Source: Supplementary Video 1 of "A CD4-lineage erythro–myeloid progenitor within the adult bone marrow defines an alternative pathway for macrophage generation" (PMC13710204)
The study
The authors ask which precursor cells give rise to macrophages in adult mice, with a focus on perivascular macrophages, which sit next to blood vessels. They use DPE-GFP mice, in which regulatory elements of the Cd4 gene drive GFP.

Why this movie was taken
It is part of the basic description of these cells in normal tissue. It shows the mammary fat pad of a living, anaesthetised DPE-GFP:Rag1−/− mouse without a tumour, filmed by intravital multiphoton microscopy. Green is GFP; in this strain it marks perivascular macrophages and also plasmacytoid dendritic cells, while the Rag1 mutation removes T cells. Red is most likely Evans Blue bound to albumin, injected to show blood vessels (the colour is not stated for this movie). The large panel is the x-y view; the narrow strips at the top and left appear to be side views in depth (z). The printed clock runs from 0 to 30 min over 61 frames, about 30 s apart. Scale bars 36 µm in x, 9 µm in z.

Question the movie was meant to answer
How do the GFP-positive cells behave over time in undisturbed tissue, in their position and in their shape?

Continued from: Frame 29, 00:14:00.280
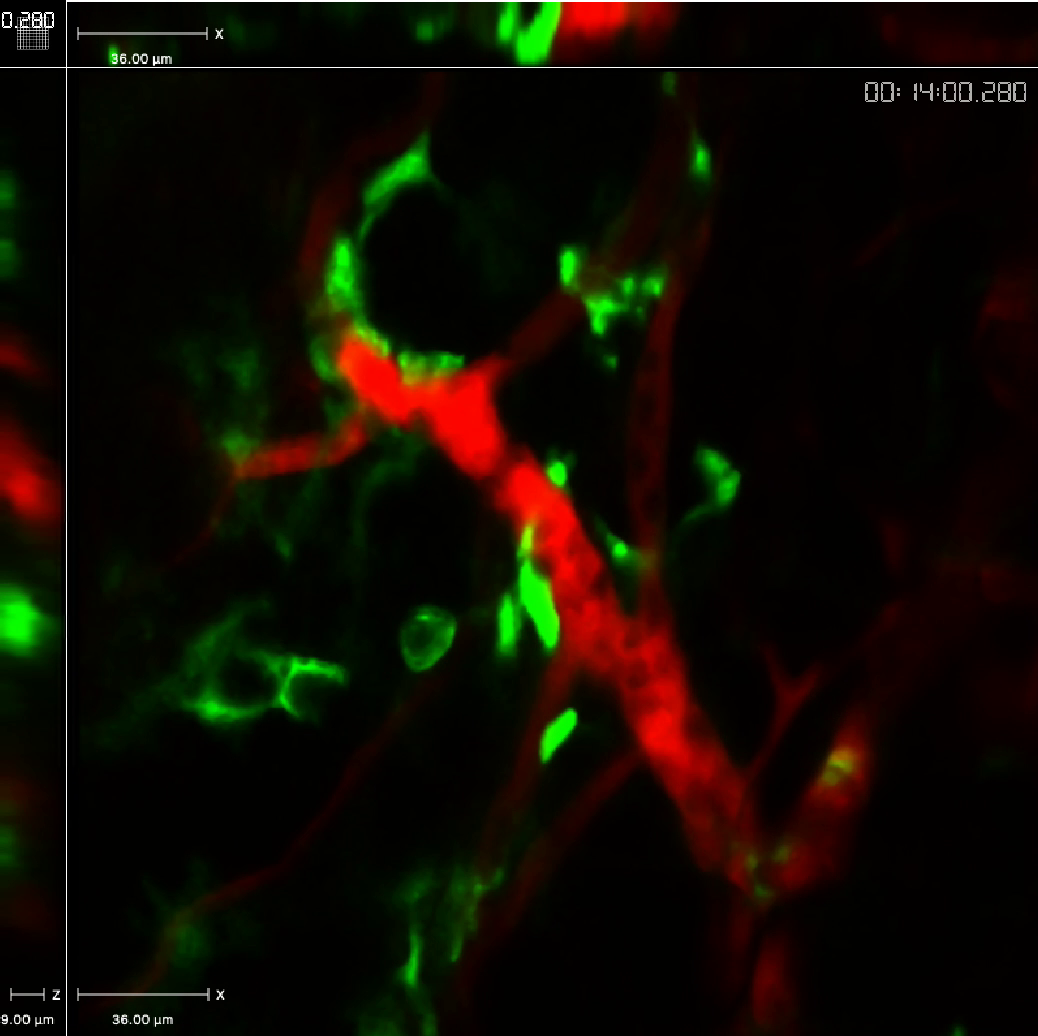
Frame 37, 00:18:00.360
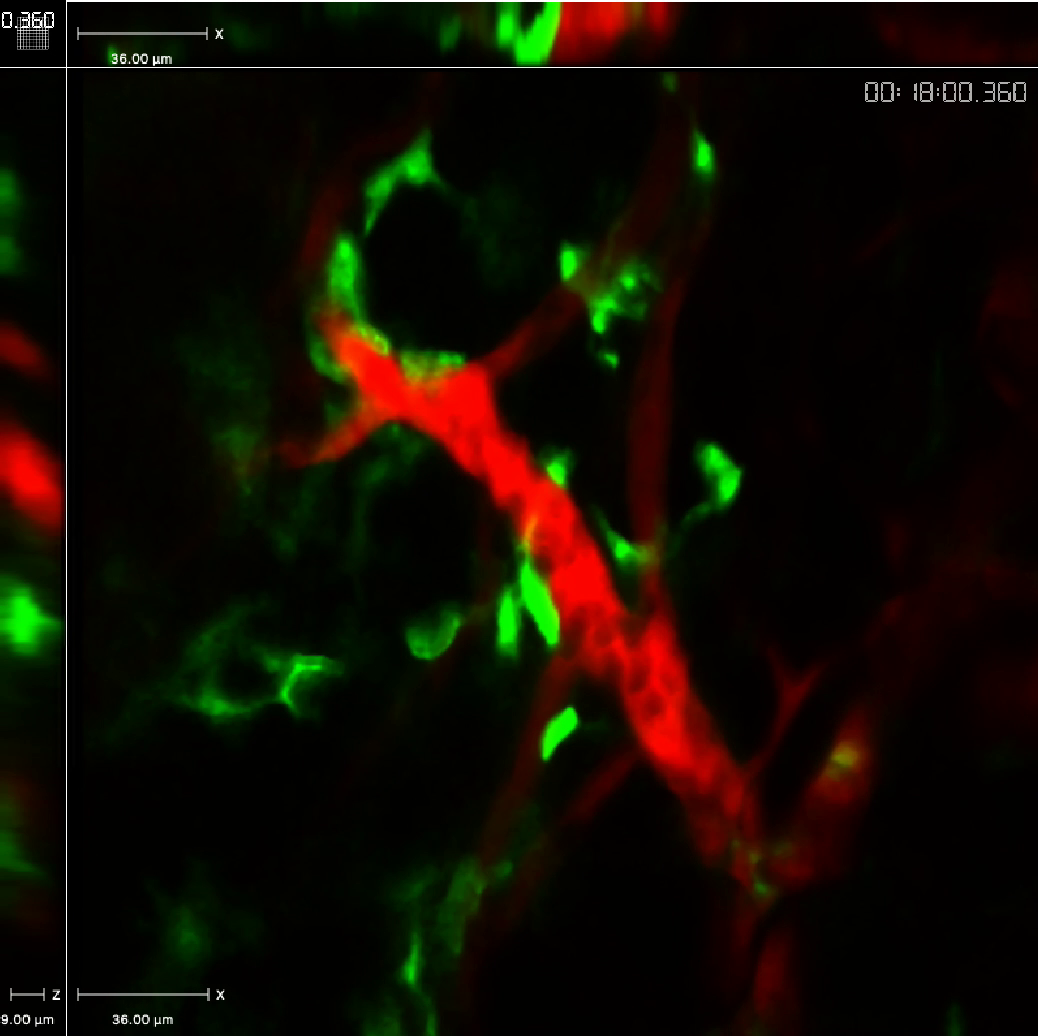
A capillary in this bed takes a brief surge of plasma while the perivascular macrophages beside it hold their stations. The vessel outside the chain around the adipocyte-like space fills brightly at 15:30, along with its continuation past the left side branch, and is dim again by 16:00. The neighbouring GFP-positive cells barely change, so a passing plasma-rich stretch or momentary flow change is likelier than a depth shift. The right-hand branch doubles its tracer at 16:30 and fades over the next minute, a second separate surge. The thin capillary past the ring meanwhile fades, consistent with intermittent perfusion, although focus may contribute there.

The lower trunk brightens and sharply outlines tracer-excluding bodies about 5–6 µm across, probably blood cells. One dark body about 6 µm across stays tucked against the large macrophage through the whole interval, while plasma beside it dims and refills. An adherent leukocyte held against the wall next to the macrophage would fit, but so would an unlabelled part of the wall, such as a bulging endothelial cell, or of the macrophage itself. It is not seen crossing the wall.

The ring opens into a cup and the cluster by the upper right branch becomes more curled, probably as the optical slice changes. No cell body migrates, and no tracer visibly leaks.

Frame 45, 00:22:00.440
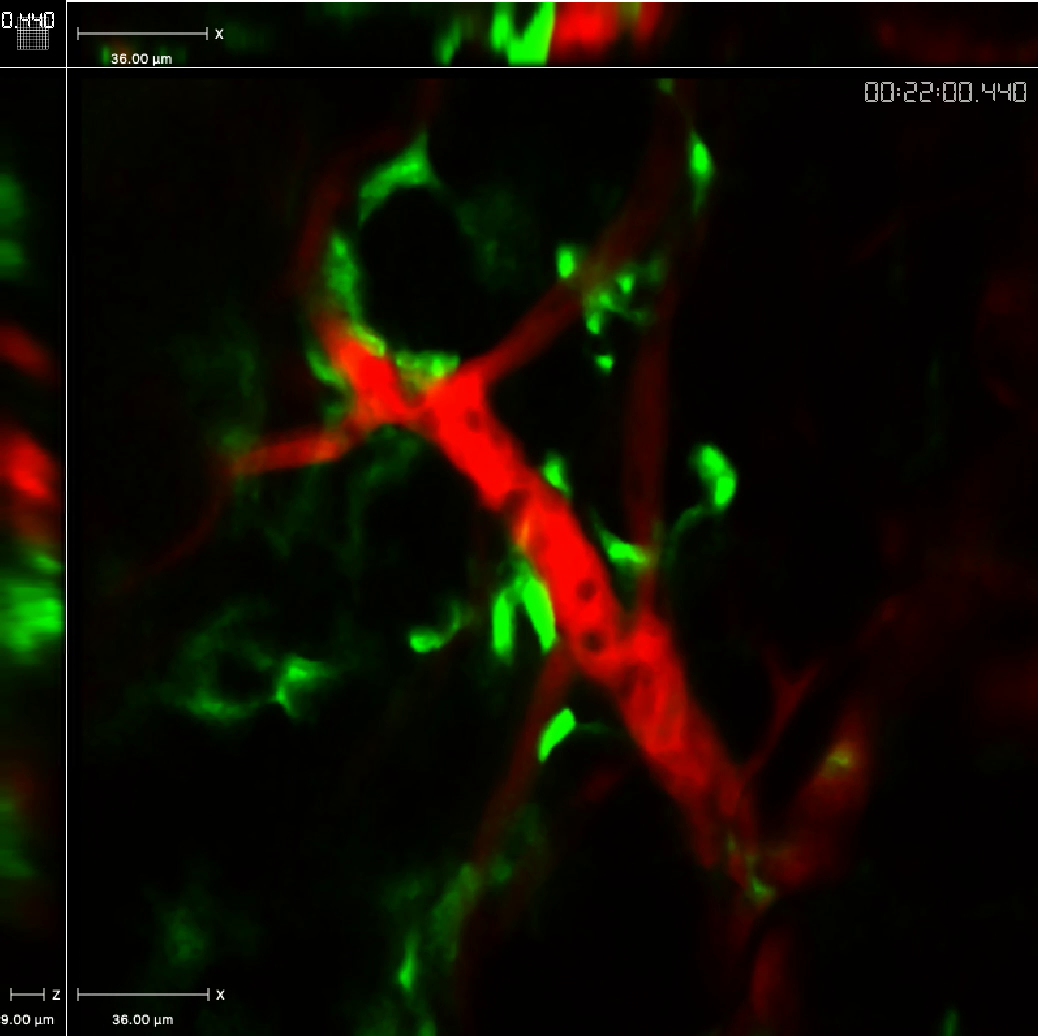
Tracer-excluding cells now hold their places inside the trunk, giving the movie's clearest evidence so far for free-standing bodies arrested in the lumen. The trunk's tracer dips at 18:30 and again at 19:30, then refills by 20:00. A body at the mouth of the lower side branch, elongated at 20:30 and round by 22:00, and another a few microns upstream, held from 21:00, then stay within about 2–3 µm while the plasma pattern below the junction changes. A third, below the upper branch point, is distinct only from 21:30. The bodies are about 5–6 µm across. Adherent leukocytes are therefore likelier here than passing cells, although stalled flow or replacement between frames remains possible. None visibly crosses the wall. The dark body tucked against the large macrophage shrinks by 19:00 and is gone by 19:30, so it detached or left the optical slice.

The perivascular macrophages beside them stay anchored, with no approach toward these bodies. By 20:00 the cup-shaped cell has thinned into an open curve, as the left side branch and its fine continuation become clearer and a lower branch fades. The depth views show the tissue sliding further, so a changing slice explains most of this. Tracer remains confined to vessels.

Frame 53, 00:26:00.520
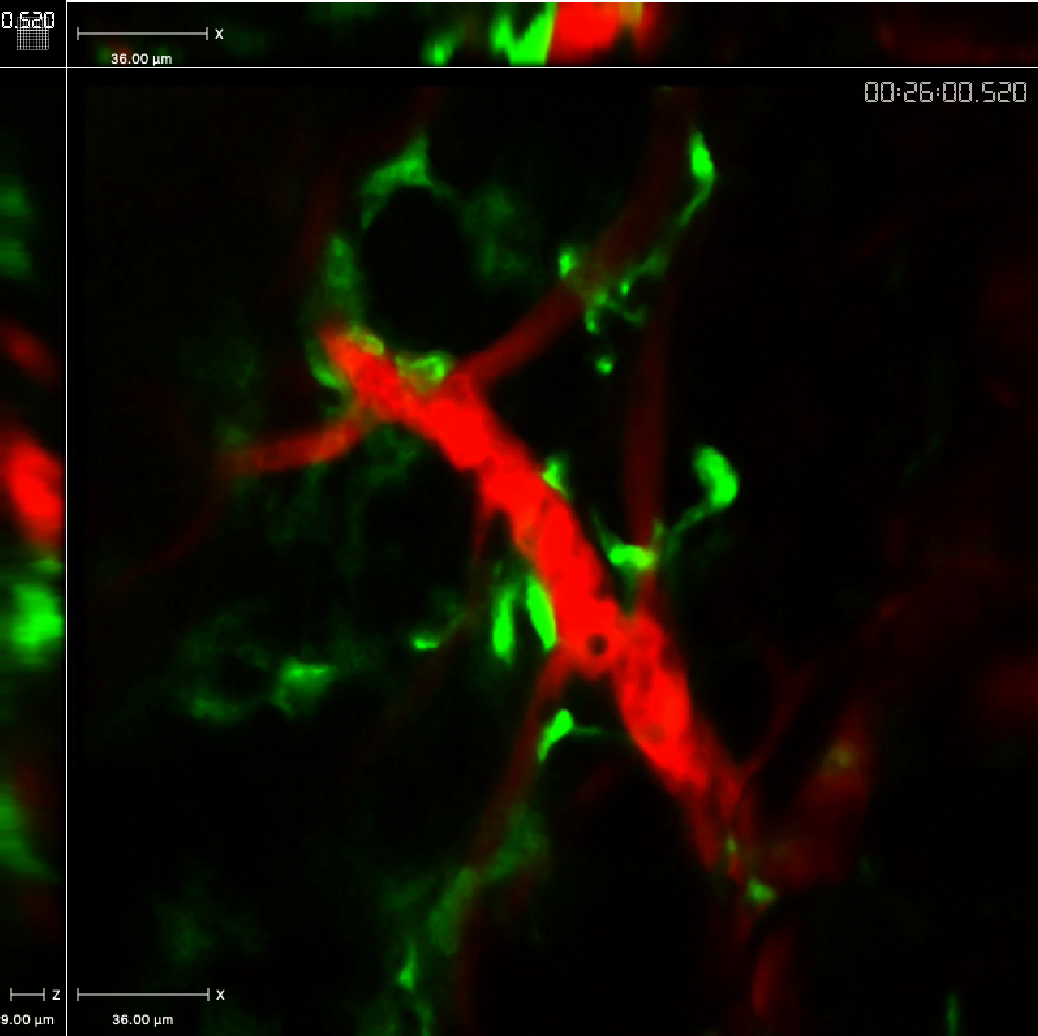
A leukocyte has probably arrested inside the trunk, at the mouth of the lower side branch. One tracer-excluding body about 6 µm across stays there, a few microns from the large macrophage, from 22:00 to 26:00, moving no more than about 2 µm. Plasma around it dims at 22:30 and refills by 23:00, so the blood is being exchanged; adhesion to the endothelium fits better than stalled flow, though a body trapped in slow or eddying flow at the fork remains possible. It does not visibly flatten or cross the wall. Its neighbours, just upstream and below the upper branch point, hold only until about 23:00, so their pauses were brief.

The lower side branch itself fills with plasma from 23:00 and dims by 24:30–25:00, another transient perfusion change without leakage, even with the body sitting at its mouth.

The perivascular macrophages keep their stations. The small cell downstream shows a fine process toward the trunk that brightens along its whole length instead of advancing at a tip, and a thin process now links the upper right cell to the nearby cluster. The chain around the adipocyte-like space fades and a fine vessel appears beside the trunk at the same time, so a change of depth has probably revealed these processes.

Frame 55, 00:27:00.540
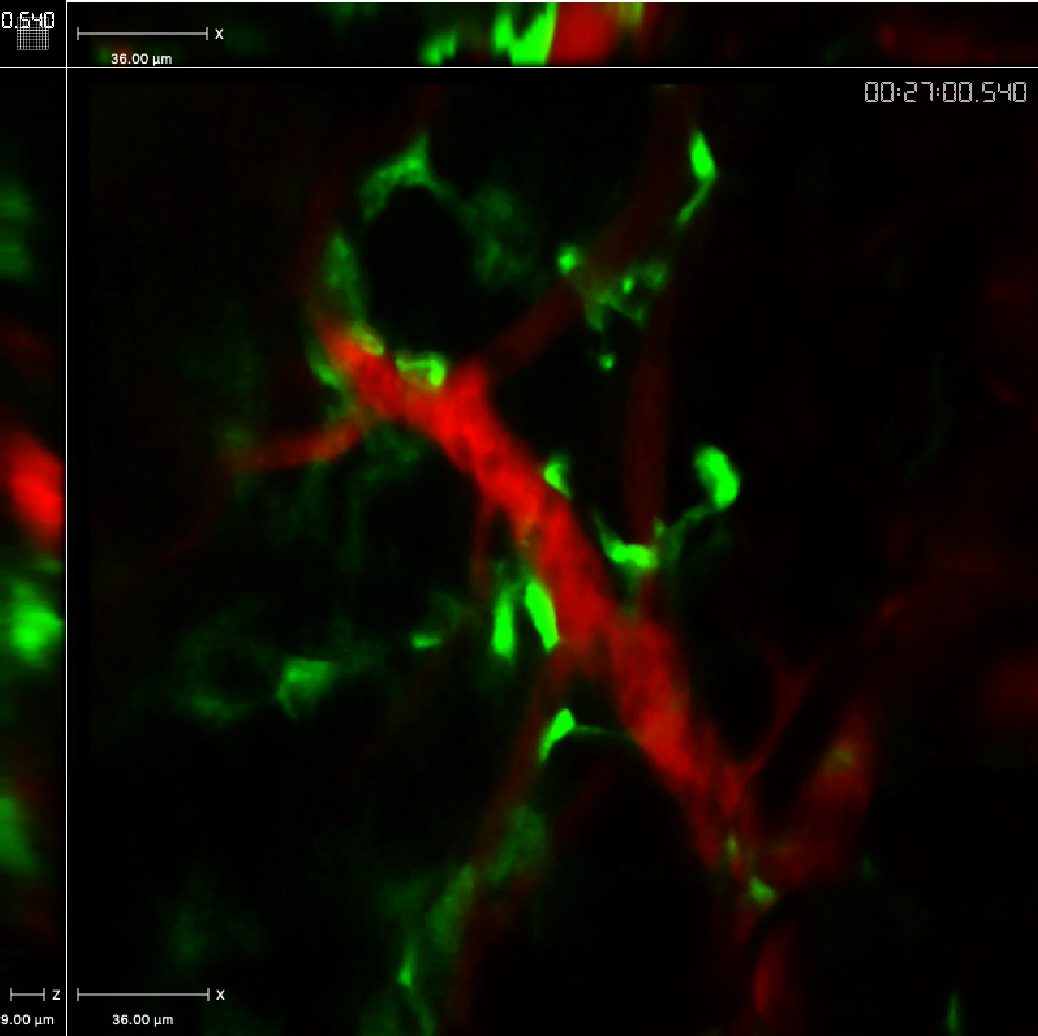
The arrested blood cell probably keeps its place in the trunk, but less distinctly. At 26:30 its round, dark profile becomes a fainter, narrower one within about a micron of the same spot at the mouth of the lower side branch, while the surrounding plasma is still bright, and a similar faint profile remains there at 27:00. The cell may have tilted, flattened or shifted slightly out of the optical plane, or another cell may have replaced it. Continued adhesion is the simplest reading, though trapping in slow flow at the fork also fits, and I cannot see it cross the wall.

By 27:00 tracer falls along the trunk and in the upper right branch while GFP stays bright, consistent with cell-richer blood arriving again.

The perivascular macrophages stay anchored. The thread joining the upper right cell to the cluster is broken, so that link was brief or moved out of focus. The small cell downstream of the large macrophage keeps a fine process directed at the trunk wall.

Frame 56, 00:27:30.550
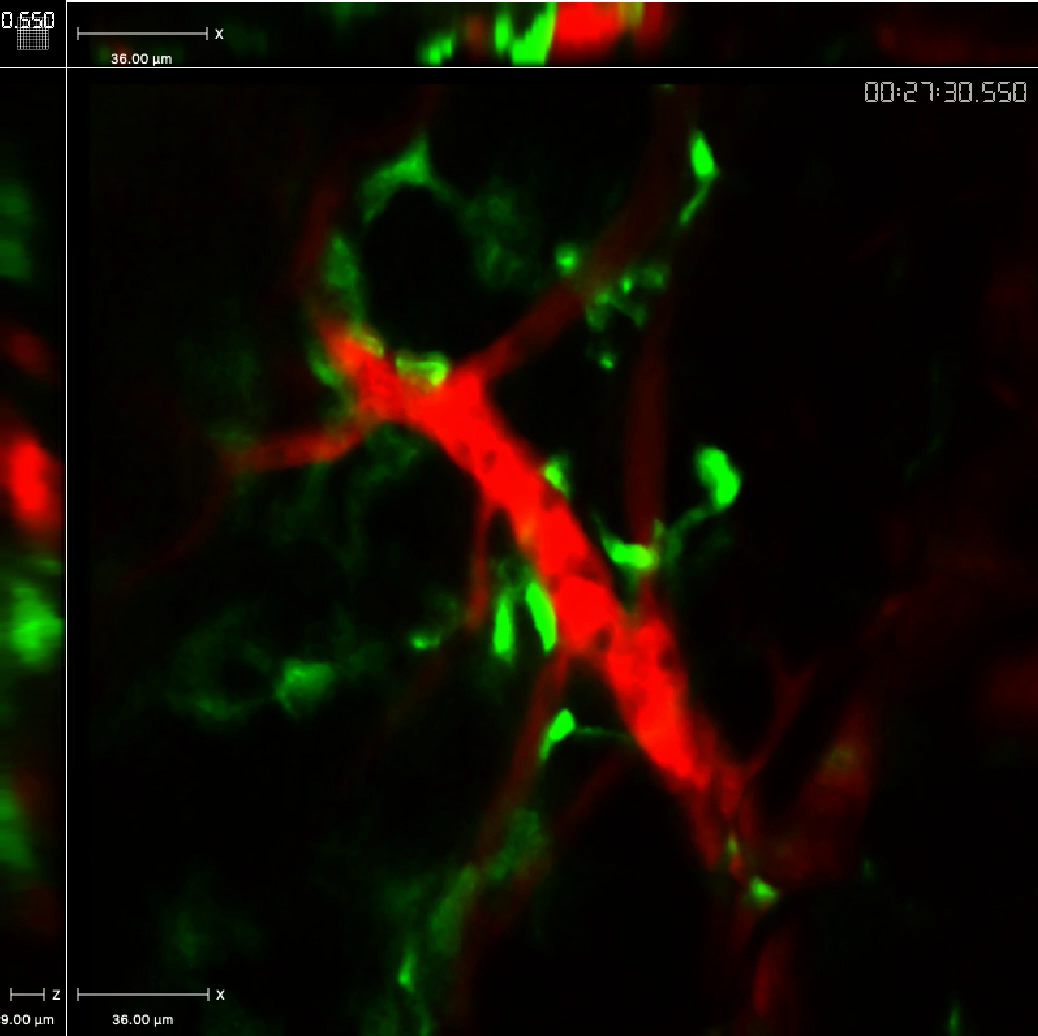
Plasma-rich blood sweeps back through the trunk within 30 s, reversing the dip in the last note, while the perivascular macrophages stay in place. Tracer rises above and below the junction, in the root of the upper right branch and in several thin branches. GFP hardly changes, so renewed plasma perfusion fits better than a depth shift.

The brighter plasma outlines several tracer-excluding bodies, about 4–6 µm across. The one at the mouth of the lower side branch is sharp again, within about 2 µm of where it sat at 26:00, so a single cell has probably stayed there through the plasma exchange. Two below the upper branch point were already faintly present at 27:00, within a micron or two of their current positions. Brief adhesion is possible for these, but replacement between frames is not excluded for any of them.

The small downstream macrophage keeps its fine process toward the trunk. No tracer spreads into the tissue, and no macrophage visibly responds to the surge.

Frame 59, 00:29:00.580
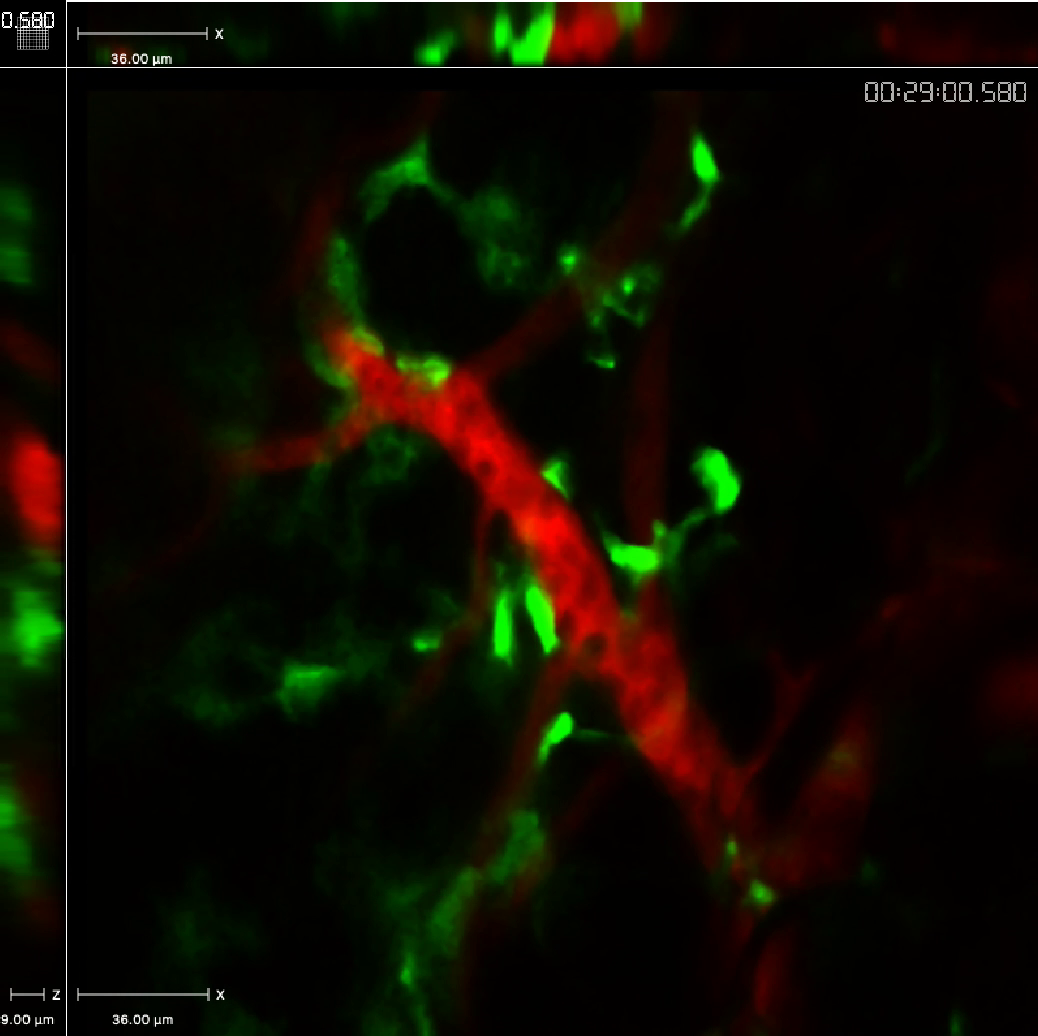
Cell-rich blood is again displacing plasma in the trunk. Tracer stays high to 28:30, then falls sharply in the last 30 s in the trunk and the root of the upper right branch, leaving a mottled column with many tracer-excluding gaps. GFP stays bright and the tissue does not brighten, so dye loss by leakage is unlikely.

The body about 5–6 µm across at the mouth of the lower side branch, near the large macrophage, is present at every time point and shifts only about 2–3 µm. A leukocyte adhering or slowly crawling would fit. Its long hold at this fork could mean a favoured adhesion site, but equally slow or eddying flow; no crossing is visible.

The perivascular macrophages keep their stations, and the small one keeps its fine process toward the trunk. The upper right cluster sharpens into thin branches and a bead becomes a short bar, as the ring cell's cap thins; these changes, spread across separate cells, again suggest a slight depth shift, although fine remodelling is possible.

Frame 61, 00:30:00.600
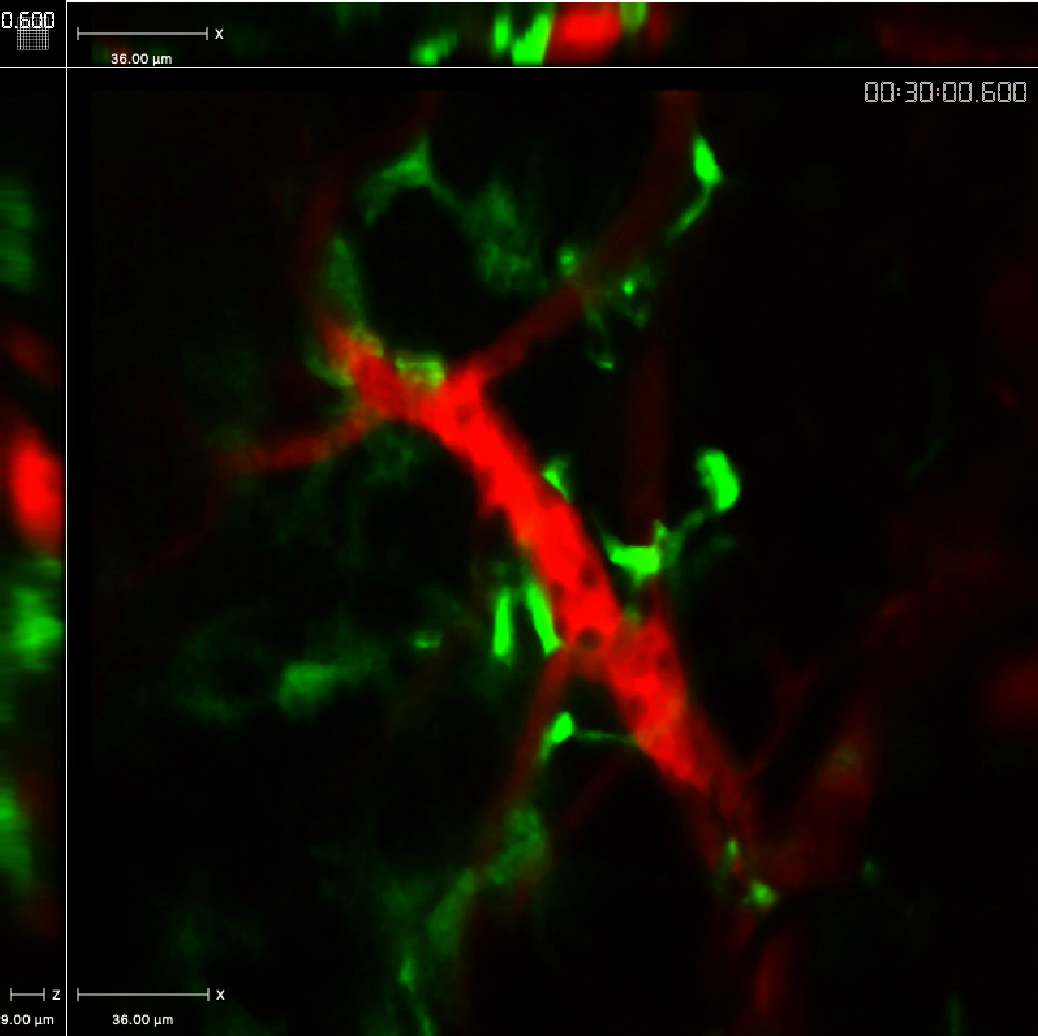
Plasma-rich blood fills the trunk again, apparently from upstream to downstream. Tracer rises first just below the upper branch point at 29:30, while the trunk below the junction is still dim, and both are bright by 30:00. The segment above the branch point stays dimmer as the upper right branch brightens, so that branch probably delivers much of this plasma.

The tracer-excluding body at the mouth of the lower side branch, about 6 µm across, stays through this exchange and moves only about 3 µm, toward the wall beside the large macrophage. That favours an adherent or slowly crawling leukocyte over a freely passing cell, though slow flow at the fork remains possible. It does not visibly cross the wall.

The small downstream macrophage's process now looks continuous to the trunk wall and seems to run on over the vessel, while a thin capillary beside the trunk fades, so a depth shift could contribute. Over 30 minutes the perivascular macrophages have stayed anchored: compact cells that remain in view keep their places within about 2–3 µm, and no tracer visibly leaks. Many outlines have altered, but the depth views show the tissue sliding several microns, so true reshaping has not been shown.

